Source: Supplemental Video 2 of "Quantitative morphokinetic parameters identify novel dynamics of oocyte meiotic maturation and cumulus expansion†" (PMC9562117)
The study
The authors mature mouse oocytes, bare or with their cumulus cells, in a closed time-lapse incubator (EmbryoScope+), time the visible steps of maturation, and test whether these measures respond to known inhibitors.

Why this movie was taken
It belongs to the test with Nocodazole (Noc), a microtubule disruptor. Oocytes from young CD1 mice were stripped of cumulus cells and released from prophase I arrest by removing milrinone. Six panels show one oocyte each in its own microwell (about 250 µm wide). Top: control (DMSO), 12.5 nM, 25 nM. Bottom: 50 nM (printed label MII), 50 nM (printed label MI), 75 nM. Transmitted light under red LED, no fluorescent marker. Images were taken every 10 min at 11 focal planes; the plane shown is not stated. Each panel has its own clock, from 0.1 h to 15.9 or 16.0 h. No scale bar.

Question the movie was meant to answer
Does Nocodazole change the visible course or timing of oocyte maturation, and does this depend on dose?

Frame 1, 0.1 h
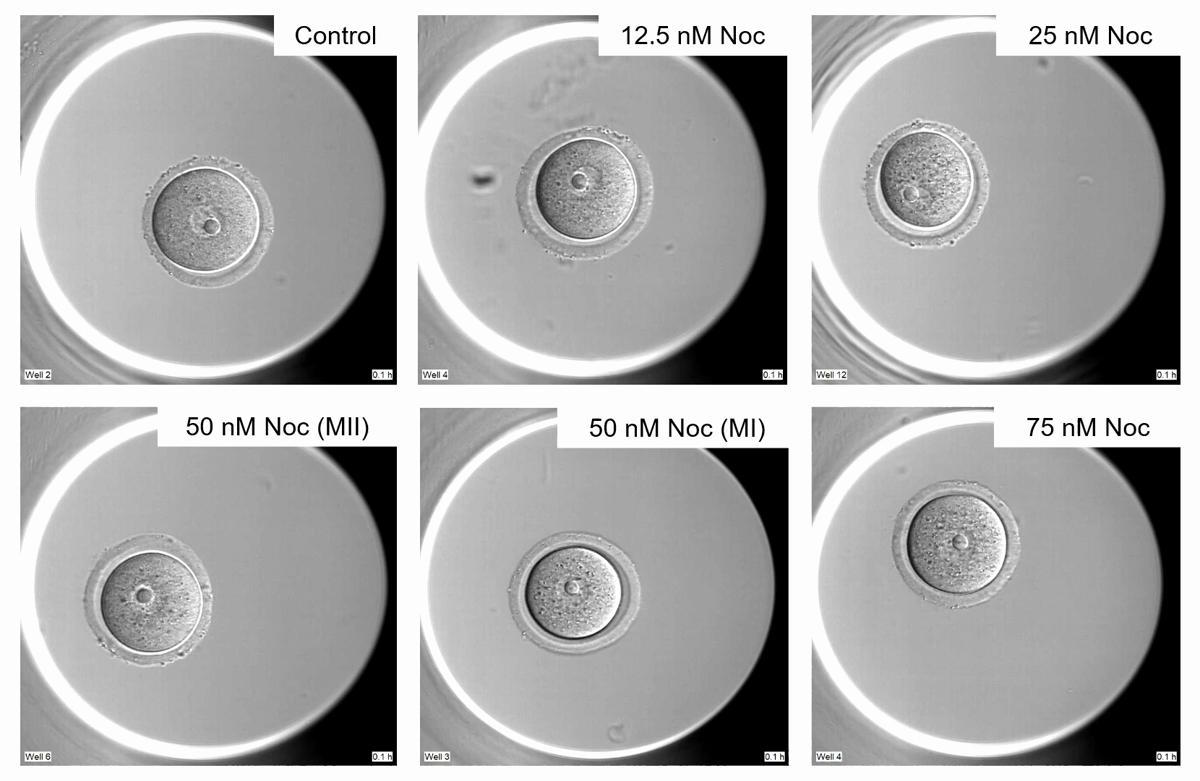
Each of these six fully grown mouse oocytes is still held at prophase I, its chromosomes enclosed in a large nucleus, the germinal vesicle. In all six panels a round nucleolus marks that nucleus, clearest in the 12.5 nM close-up where the faint nuclear outline surrounds it; no oocyte has a polar body. The nucleus lies nearer the cortex in the 25 nM oocyte than in the control. A zona pellucida, the glycoprotein coat, encloses each cell across a narrow perivitelline space.

From other work, high cAMP keeps CDK1 inactive during this arrest, and milrinone preserves it by blocking the phosphodiesterase PDE3A. With milrinone removed, cAMP should fall and CDK1 activate, dissolving the nuclear envelope. Microtubules then build a spindle, actin moves it to the cortex, and homologous chromosomes separate as a small polar body is pinched off, before arrest at metaphase II.

Nocodazole limits tubulin polymerization, so it should spare nuclear breakdown but impair the spindle. Poorly attached chromosomes would keep the spindle checkpoint restraining APC/C, delaying or blocking polar body extrusion. The spindle is not visible here, so nuclear loss and polar body formation must report progress. The paired 50 nM oocytes, labelled MII and MI presumably by outcome, suggest an intermediate dose; at this point nothing visible separates the treatments.

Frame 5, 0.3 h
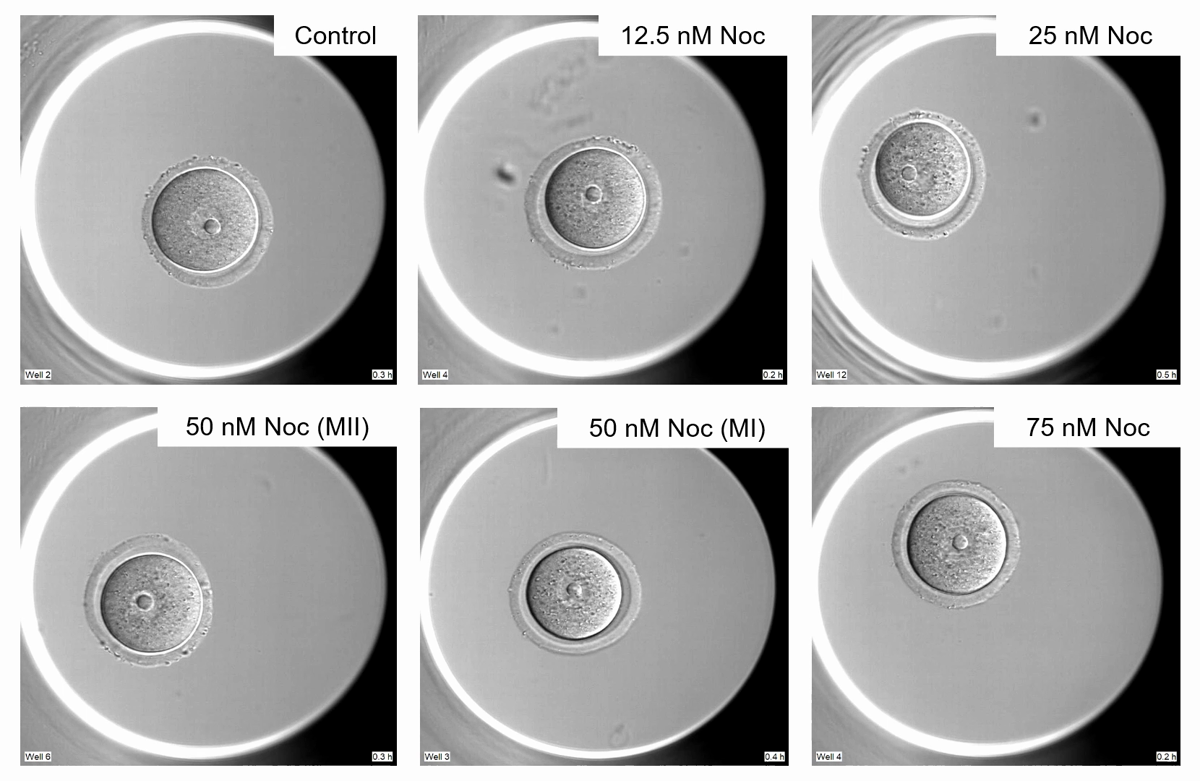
All six oocytes still hold their chromosomes inside an intact germinal vesicle: a nucleolus remains visible in every cell and none has a polar body. This delay fits the control chain after milrinone removal. PDE3A must first degrade stored cAMP, PKA activity must fall, and CDK1 must then be dephosphorylated and amplify its own activation before the nuclear envelope gives way. In other work on bare CD1 oocytes in the same type of incubator, nuclear loss was complete about 0.9 h after imaging began (PMC11099657), so these early minutes are probably biochemical change that transmitted light cannot show.

The nucleolus of the 50 nM (MI) oocyte looks less sharply outlined, but a small focus shift or rotation could do that, so I would not call it early breakdown. In the 25 nM oocyte the nucleolus now lies closer to the cell centre; because the whole cell has shifted, rolling is as plausible as nuclear migration. Panel clocks already differ (0.2 to 0.5 h), so doses must be compared by each oocyte's own clock.

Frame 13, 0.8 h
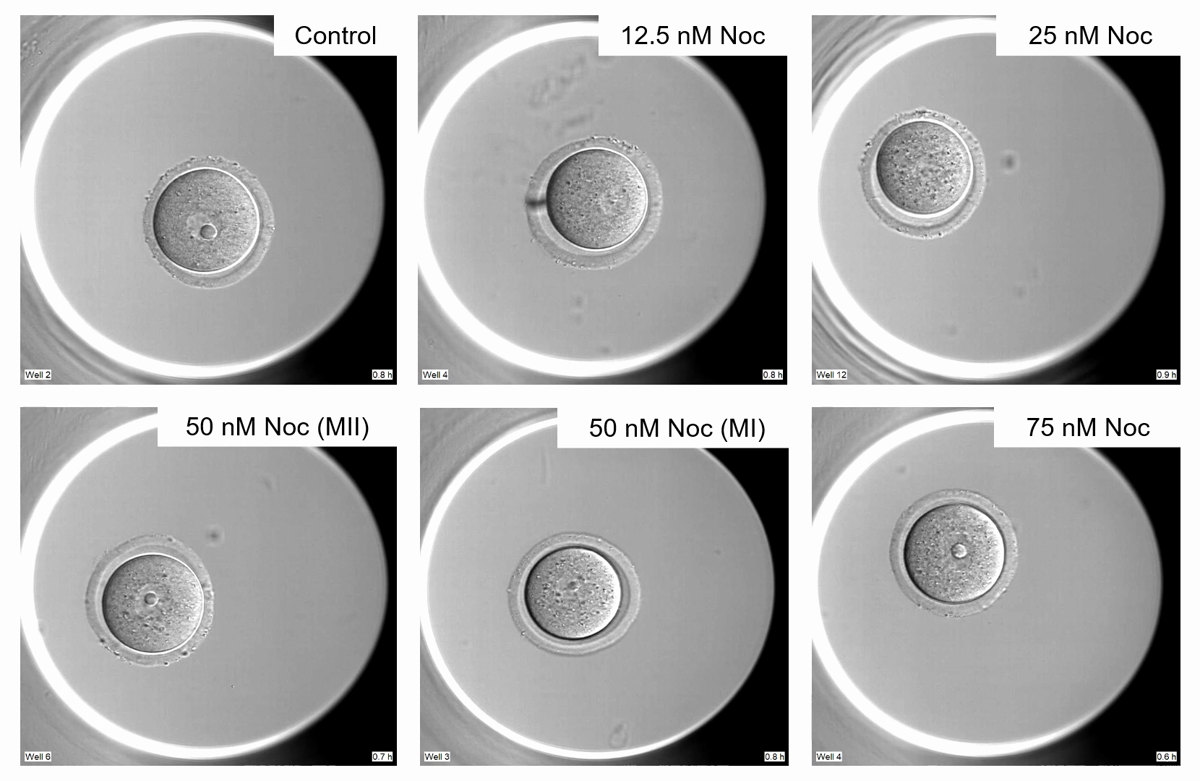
Nuclear breakdown appears to have begun in three oocytes. The 12.5 nM and 25 nM cells lose their distinct nucleolus between about 0.6 and 0.9 h, leaving a faint patch in the former and granular cytoplasm in the latter. The 50 nM (MI) oocyte now keeps only indistinct remnants; its blurred nucleolus earlier may have been an early sign, though focus still cannot be excluded. The cell margins stay sharp in all three, but persistence will be the better test.

CDK1 has probably crossed its activation threshold there: it phosphorylates lamins and nuclear pore proteins, opening the envelope, and the nucleolus disassembles at about the same time. The control and 75 nM oocytes (0.8 and 0.6 h) keep clear nucleoli, and the 50 nM (MII) cell a fainter one, so the order does not follow dose. That fits breakdown not needing microtubules, with oocyte-to-oocyte variation in timing. The timing agrees with the roughly 0.9 h of other work, in which milrinone was washed away before the cells were loaded (PMC11099657), so each clock probably starts a little after release.

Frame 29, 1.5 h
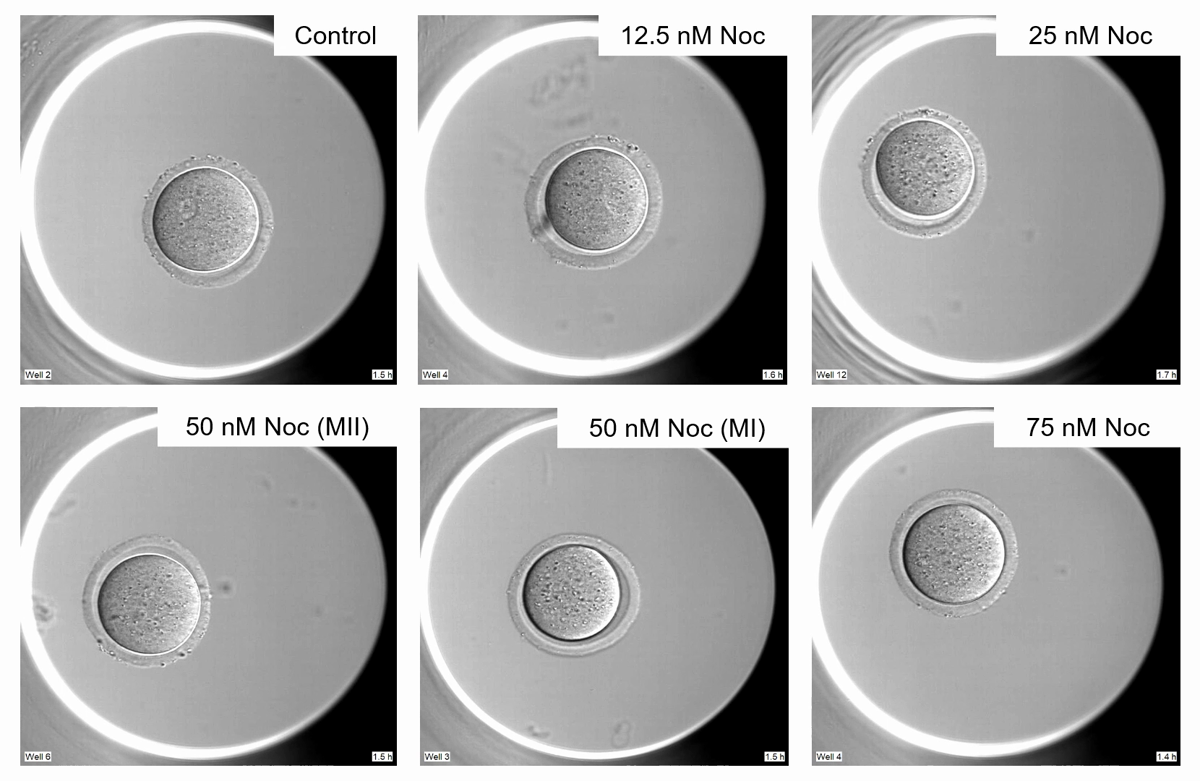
All six oocytes have now passed germinal vesicle breakdown and resumed meiosis. On their own clocks the 75 nM nucleolus vanishes between 0.6 and 0.8 h, the 50 nM (MII) one between 0.7 and 0.9 h, and the control's between 0.8 and 1.0 h, so the control is the last rather than the first. The nucleoli stay absent in the 12.5 nM, 25 nM and 50 nM (MI) oocytes, which supports true breakdown there rather than a focus shift.

Each late nucleolus was still distinct one image before it vanished. Such an abrupt loss fits switch-like CDK1 activation, in which CDK1 turns on its activator CDC25 and restrains its inhibitor WEE1B. Even 75 nM Nocodazole has not blocked or visibly slowed this step, though one oocyte per condition cannot reveal a small delay.

A faint round patch appears in the control from about 1.2 h, away from the former nucleolus; its identity is unclear. It could be a nuclear remnant, or an organelle-poor zone around the condensing chromosomes. These chromosomes are probably now recruiting microtubules, the first stage at which the drug should matter. No polar body is visible yet.

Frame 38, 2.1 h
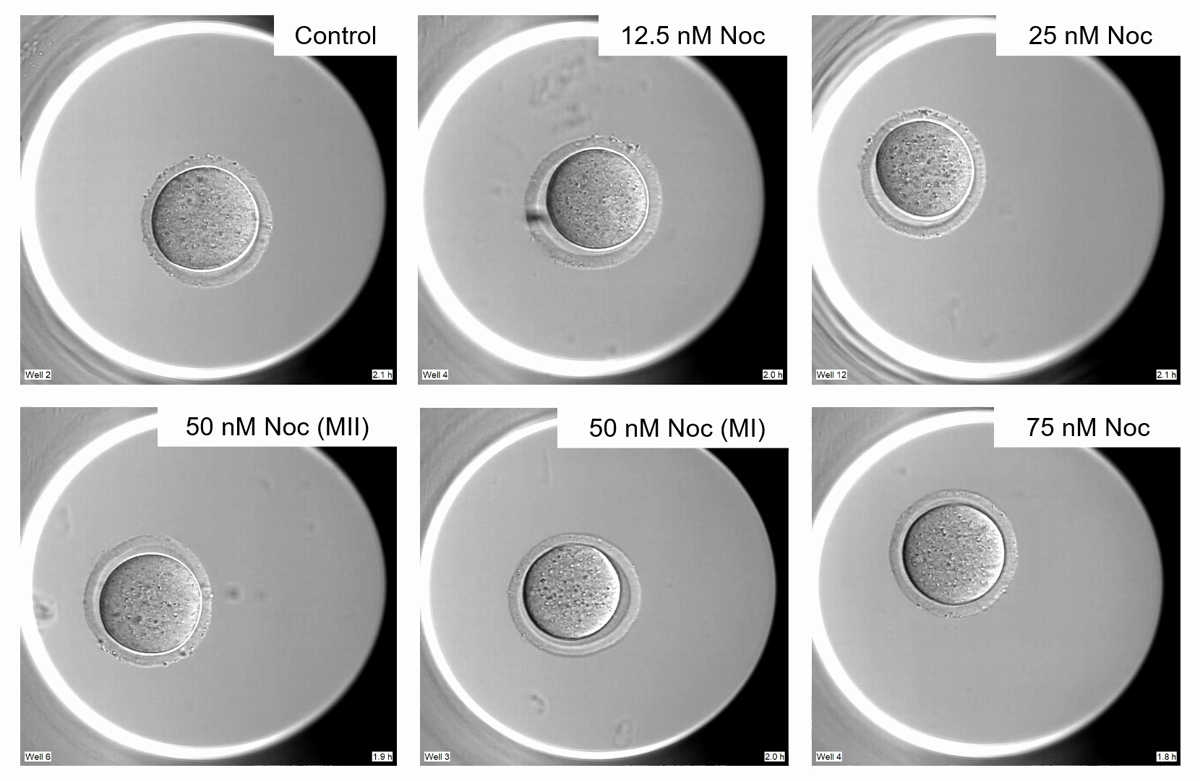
All six oocytes are now in early meiosis I, and the stage that depends on microtubules is proceeding almost out of sight. The nucleoli have not returned in the five drug-treated cells, which further supports irreversible breakdown, and no oocyte has a polar body. The control's faint round patch weakens after 1.7 h but can still be traced at about 2.1 h. It may be a nuclear remnant dispersing into the cytoplasm, or the organelle-poor zone around chromosomes and a young spindle. The second reading is plausible because, in two untreated oocytes filmed for the same study, a pale patch after breakdown drifts to the place where the polar body later forms. Here it is too faint to follow that far.

In other work, mouse oocytes, which lack centrioles, gather microtubule-organizing centres around the chromosomes at this stage and build a ball of microtubules that later becomes bipolar. Nocodazole is probably already weakening this assembly at the higher doses, but the rounded cells and granular cytoplasm show no dose-related difference. Equal appearance therefore cannot mean equal spindles; polar body extrusion remains the informative readout.

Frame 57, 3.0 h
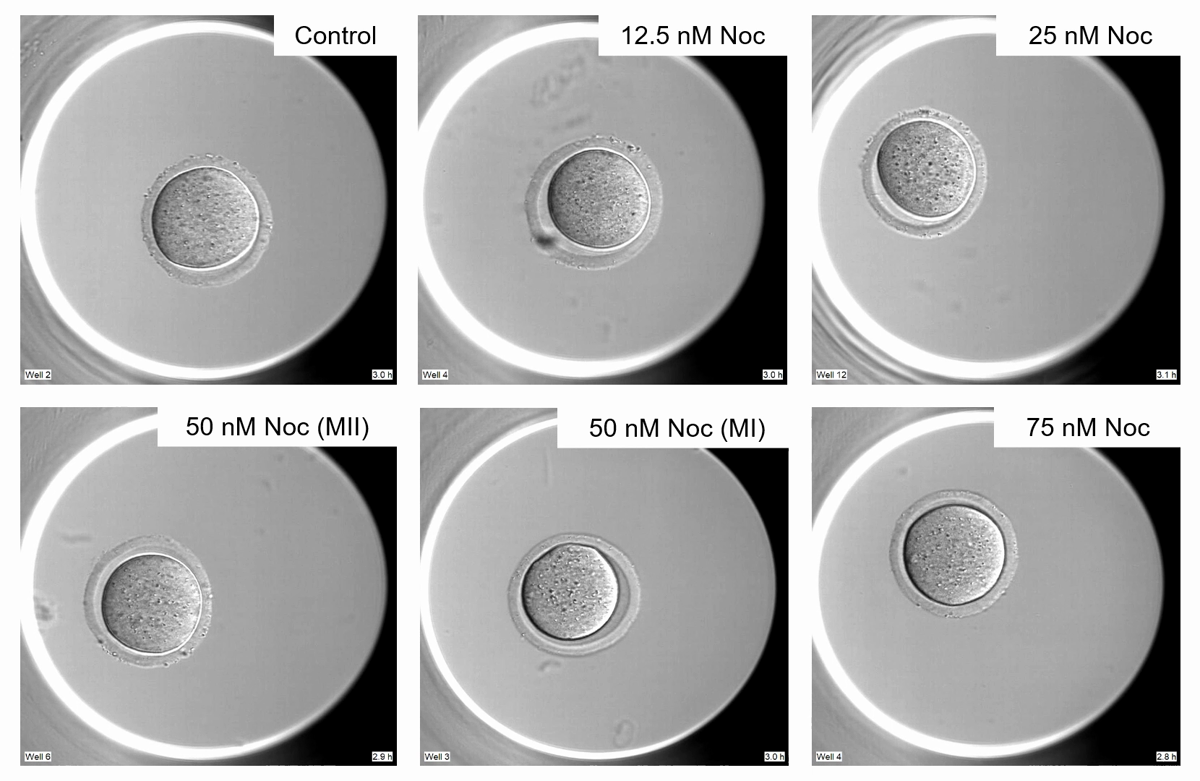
All six oocytes remain in early meiosis I, with no polar body and no returning nucleus by about 3 h, so this interval brings no visible stage change. That is expected even in the control. In other work, mouse oocytes spend several hours in prometaphase I, turning a microtubule ball into a bipolar spindle and slowly correcting kinetochore attachments while cyclin B1 and CDK1 activity climb. The shared silence is therefore normal timing and cannot yet be read as a drug-imposed checkpoint delay.

The cortex has begun to change shape in two cells. From about 2.3 h the control flattens along its lower margin and one upper flank, and the 50 nM (MI) oocyte develops a slightly flattened upper margin. Both persist to 3.0 h. Local cortical remodelling or contact with the zona could cause this; because the untreated cell does it too, and more clearly, Nocodazole is not needed to explain it. The blurred dark body beside the 12.5 nM oocyte drifts along the zona, but it approached from outside the zona in the first half hour, so it is debris rather than a polar body.

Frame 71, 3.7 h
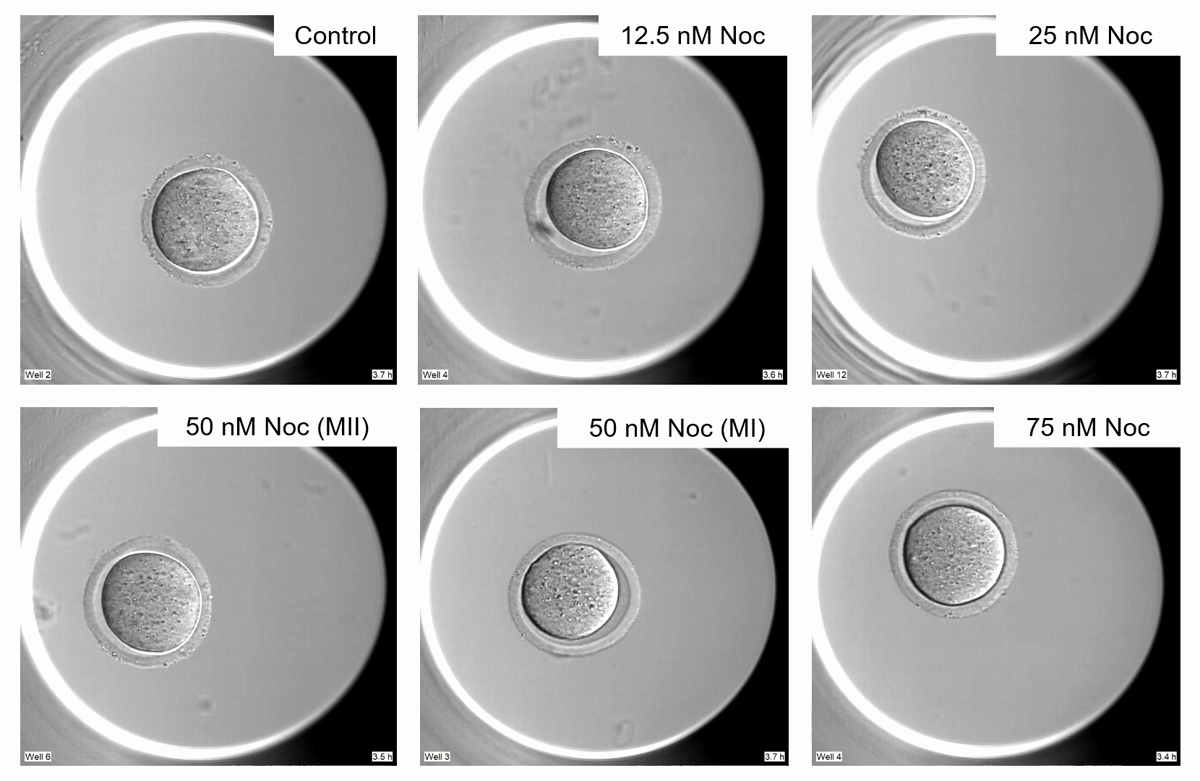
All six oocytes are still in meiosis I, about 2.5 to 3 h after nuclear breakdown. None has extruded a polar body or regained a nucleus by 3.4 to 3.7 h on its own clock, so even 75 nM Nocodazole still cannot be told from control by stage.

The control's cortex is being reshaped rather than simply settling: the lower margin that was flat at 3.0 h rounds out, while an upper flank straightens and dips slightly by 3.7 h. The 12.5 nM oocyte begins to flatten along one side by 3.6 h, and the slight flattening of the 50 nM (MI) cell persists only faintly. Change in the untreated cell argues against a drug effect. In other work, Mos signalling acts through Arp2/3 to thicken subcortical actin and drive myosin II from the cortex, which lowers tension and helps the spindle move outward (PMC4725770). That softening could let the margin deform, but zona contact or a small rotation would look the same.

The control is probably assembling or elongating a bipolar spindle, whereas higher doses may already have left kinetochores poorly attached. The checkpoint's effect should become visible only when the control divides.

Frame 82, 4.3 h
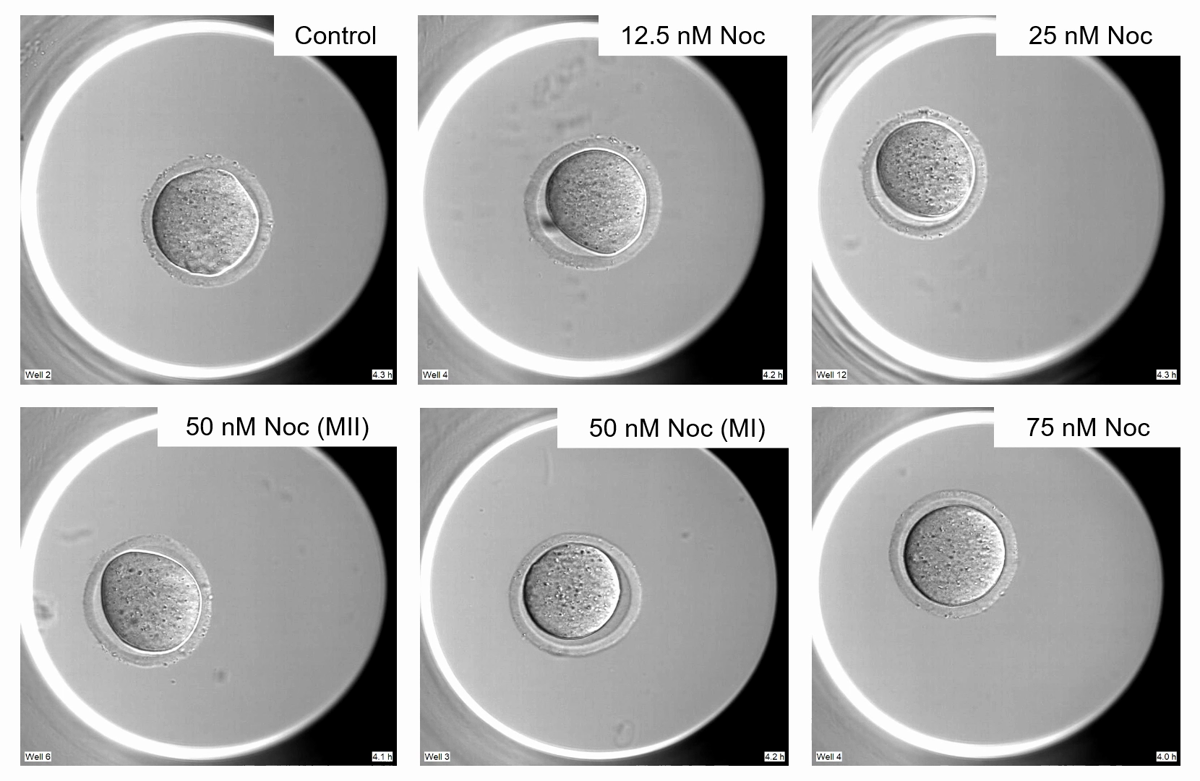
The oocytes are still in meiosis I, without a polar body at 4.0 to 4.3 h, but the cortex of several is becoming easier to deform. The control, already faceted earlier, now has a flattened upper side and an uneven, wrinkled lower margin. The 12.5 nM oocyte's flattening deepens by about 4.0 h and stays so, and the 50 nM (MII) oocyte loses its round outline between 3.7 and 4.1 h. The 25 nM and 75 nM cells remain nearly round.

Persistence in the control weakens any link to the drug, and the shape change does not follow dose. It becomes strong roughly 3 h after nuclear breakdown, during the period when, in other work, Arp2/3 progressively thickens subcortical actin downstream of Mos, displaces myosin II from the cortex and lowers tension (PMC4725770). Softening of this kind is the likely cause, though zona contact may set where each cell flattens. The rounder 75 nM oocyte may simply be later or differently oriented. These deformations do not show spindle migration or anaphase.

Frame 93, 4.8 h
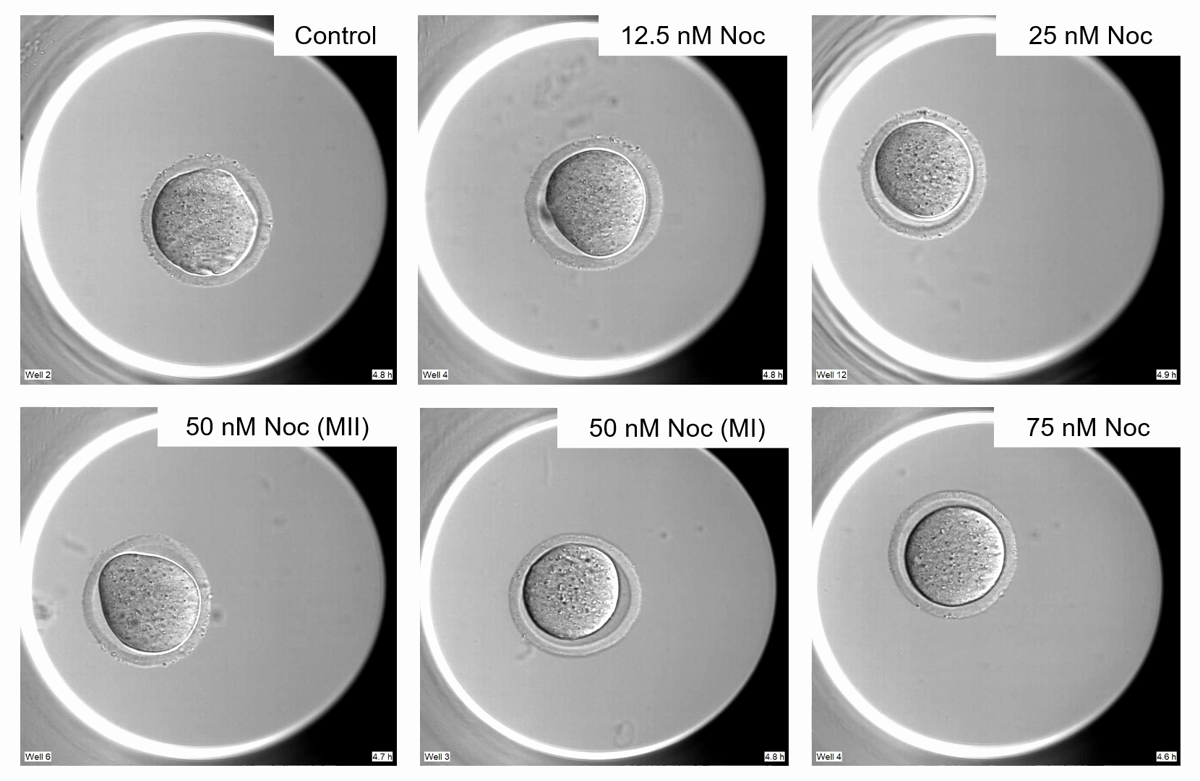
All six oocytes remain in meiosis I, with no polar body by 4.6 to 4.9 h, while cortical deformation continues in only some of them. The 50 nM (MII) oocyte changes most, its upper side flattening into a blunt corner. The control stays angular with an uneven lower margin, and the 12.5 nM oocyte keeps its flattened side and a more tapered lower end. The 25 nM and 75 nM oocytes stay nearly round, and the 50 nM (MI) cell shows at most slight flattening.

The two 50 nM oocytes now differ in shape at the same dose, so drug concentration alone does not set the deformation. Each cell's own timing of cortical softening, or its contact with the zona, probably matters more. Whether the softer cells are also those that divide is a guess to test later. In other work, polar body extrusion comes several hours after this point, so its absence does not yet indicate a checkpoint delay.

